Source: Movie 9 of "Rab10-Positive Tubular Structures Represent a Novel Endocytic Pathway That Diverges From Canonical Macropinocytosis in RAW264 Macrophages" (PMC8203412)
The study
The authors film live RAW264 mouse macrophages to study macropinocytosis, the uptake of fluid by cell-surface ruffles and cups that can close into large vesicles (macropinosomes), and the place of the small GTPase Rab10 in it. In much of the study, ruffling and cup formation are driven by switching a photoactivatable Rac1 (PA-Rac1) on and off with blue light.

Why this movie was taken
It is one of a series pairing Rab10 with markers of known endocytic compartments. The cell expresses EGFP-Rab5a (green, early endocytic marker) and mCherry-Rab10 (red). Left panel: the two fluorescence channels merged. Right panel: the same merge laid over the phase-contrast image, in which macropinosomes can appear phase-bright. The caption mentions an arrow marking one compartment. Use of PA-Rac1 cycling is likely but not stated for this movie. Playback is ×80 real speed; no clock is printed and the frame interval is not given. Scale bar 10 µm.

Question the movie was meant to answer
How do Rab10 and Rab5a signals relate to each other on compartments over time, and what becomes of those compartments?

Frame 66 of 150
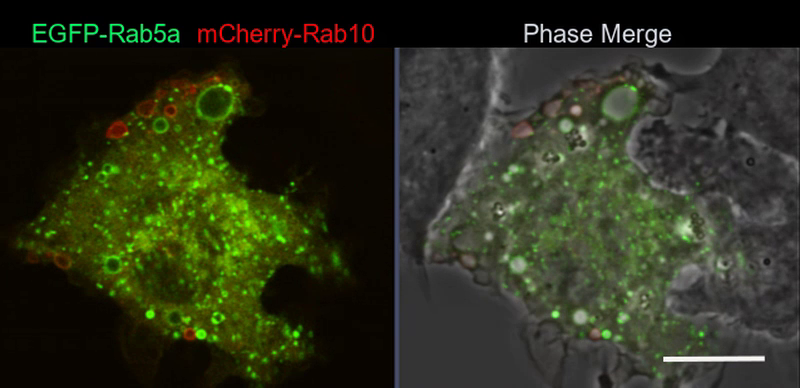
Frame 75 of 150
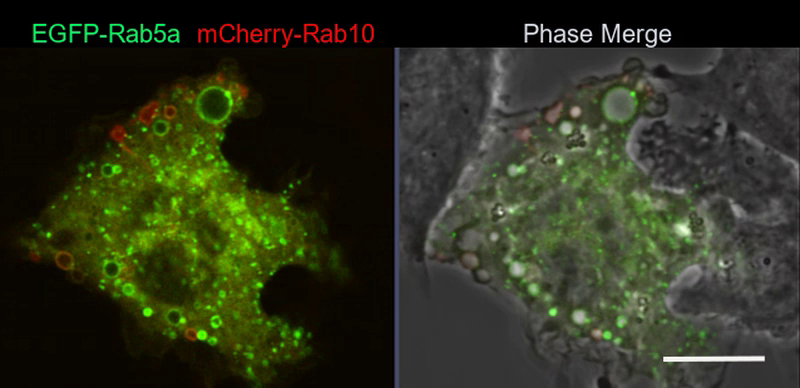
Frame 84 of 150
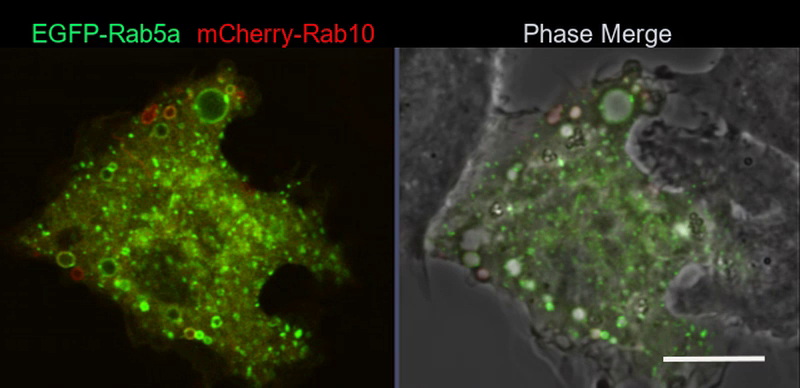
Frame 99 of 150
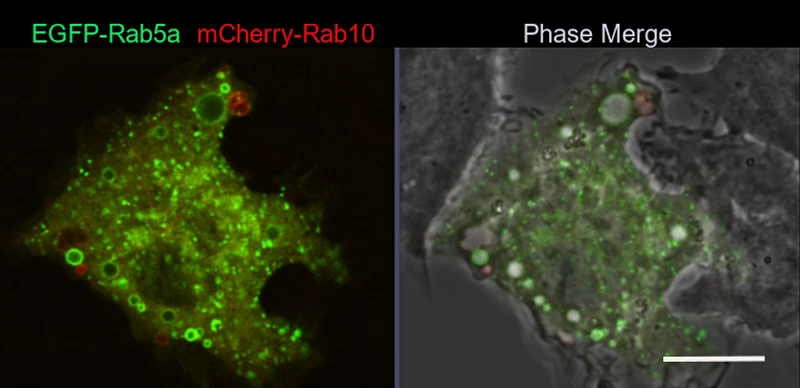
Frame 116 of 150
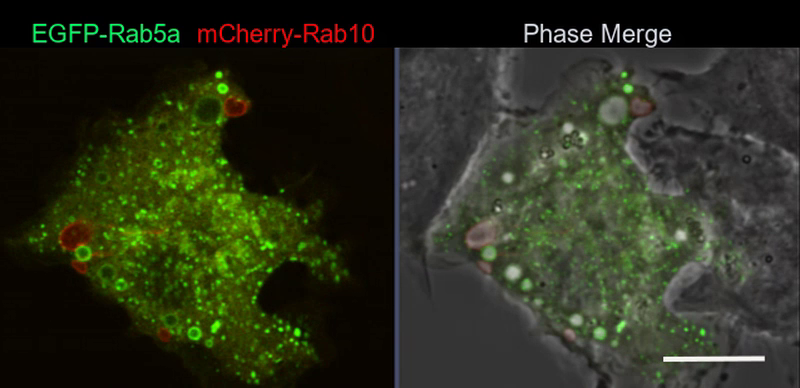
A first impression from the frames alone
Rab10 leaves separated compartments in one shared time window, whatever their fate. Seen: three well-separated vacuoles pass through mixed rims to Rab5a in about frames 77-98. In the same window the tubulating upper compartment vanishes (about 81-84) and the paired upper compartments disappear (about 86-98). The lower ring had stayed Rab10-rich from about 52 to 77 before joining in. A second spell of Rab10 loss occupies about 128-150, this time without conversion. Inference: a cell-wide change, for example a Rac1 or phosphoinositide transition, may end the Rab10 state, while local state such as sealing decides between conversion and collapse. That differs from each compartment keeping its own clock. Light switching of PA-Rac1 is an obvious candidate, but it is not stated for this movie. New Rab10 compartments near the large vacuole and at the tip do persist or build up in the later part of the window, so the effect would be incomplete.

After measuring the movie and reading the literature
Rab10 loss overlaps in time, without clear synchrony
In one macrophage, nine of ten Rab10-coated pockets lost their coat within about 80 seconds, three of them becoming Rab5 vacuoles, but this bunching is not clearly beyond what their ages predict and two close neighbours gained Rab10 meanwhile.

Several separated compartments do lose Rab10 in frames 75-99. That they share a cell-wide signal is not shown, and the tests that would decide it, the illumination log and cells without PA-Rac1, cannot be run here.

After removing repeated frames the movie has 51 images, about 10 s apart as judged from Figure 6's labels. Three rings pass from Rab10 to Rab5a: their red/green rim ratio falls to about 0.4 by frame 99, with half-points at frames 84, 83 and 91. The third was only weakly red. The tubulating upper compartment and the upper pair vanish in the same 80 s. Cytoplasmic red is flat, so this is not bleaching.

Some measurements favour the reader. Of ten Rab10 compartments listed at frame 75, nine are gone by frame 99, and the loss rate is 2.3-2.6 times that of the rest of the movie (uncorrected p=0.05 and 0.023). The window was picked by eye. Others do not: shuffling lifetimes among births gives 7.7 expected losses against 9 (p=0.31), any-window tests give p=0.13-0.35, and a 9-of-10 fraction arises somewhere in about half of shuffles. Most of the ten had formed in frames 49-69, and the median lifetime is 24 frames. These tests are weak: nine compartments forced to end together are detected only 37% of the time. The statistics therefore leave the matter open.

What weighs against a cell-wide switch is the neighbours. Both measured close neighbours gain Rab10 in the window, one touching the converting tip ring, one beside the large vacuole, and two further Rab10 cups appear. An all-compartment end of the Rab10 state would not leave these untouched, although a signal that spares new cups could. The source's Figure S1 already plots two adjacent compartments going opposite ways in another cell. The second spell, frames 128-150, coincides with dimming of both channels.

Five other movies gave no clustering, with a crude tracker and the same low power. In the paper's cycling the imaging light itself activates PA-Rac1, and no break in imaging is visible, but whether this cell carries PA-Rac1 is not stated. That Rac1 deactivation lets cups finish is published.

The likeliest account, about 70%, is that each compartment mostly follows its own course and the overlap reflects similar ages. Sealing as the local cause was not tested. One side result stands: one strongly Rab10-rich ring at the lower margin converts to Rab5a, outside the crop of Figure 6B.

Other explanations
Weak or age-dependent cell-wide influence, acting on older compartments and sparing new ones. For: 9 of 10 lost, rate rise p=0.023-0.05 uncorrected. Against: shuffle p=0.07-0.31, window chosen afterwards, jittered lists p 0.06-0.50. Not excluded; about 18%.
Cell-wide Rac1-off step. For: Rac1 deactivation lets cups finish and gain maturation markers (PMC4179697). Against: the paper's EGFP-Rab10 cycling uses the imaging light itself, and the image series runs without a visible break; new Rab10 cups grow in the window. The illumination log and PA-Rac1 expression of this cell are unknown. About 7%.
Cell-wide phosphoinositide change. Akt-PH is cup-local in Figure 8 and movie 15; no lipid probe here. About 4%.
Bleaching, focus or display. Against for 75-99: cytoplasm red is 65 to 64 while neighbours brighten. About 1%; it does contaminate frames 116-150.

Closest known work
PMC8203412 (opened): nearest; same movie, same collapse and Rac1-off idea, and opposite neighbours in Figure S1. Left as new: only a timing comparison across compartments, which is inconclusive, and one Rab10-rich ring seen converting to Rab5a.
PMC4179697 (opened, passages): reviews Fujii 2013, where light-off lets cups close and gain Rab21; a shared Rac1 trigger is known, without Rab10.
PMC2726762 (opened, passages): Rab21 about a minute after Rab5 on RAW264 macropinosomes; no Rab10 result seen in the passages read.
Liu et al. (reference 19 of the source): transient Rab10 on early macropinosomes, known only through the source's discussion; not found openly.
PMC8980073 (abstract only): Rab5-to-Rab7 conversion in Dictyostelium.

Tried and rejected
Tests the claim needs and that cannot be run: alignment to the illumination log, cells with and without PA-Rac1, a Rac1 or lipid probe in this cell.
Automatic tracking of the main movie gave p=0.004, but its longest run of ends follows frame 119, where the cell dims; not used for frames 75-99. The first forced-synchrony control was detected every time, but it imposed near-total synchrony; with 3, 5, 7 or 9 compartments forced together, detection was 9, 14, 20 and 37%, so a non-significant shuffle is not evidence of independence. Restricting to 19 visible births gave p=0.16-0.35. Jittering times and dropping four events gave median p=0.21, range 0.06-0.50. The hand list is subjective at merges and splits.

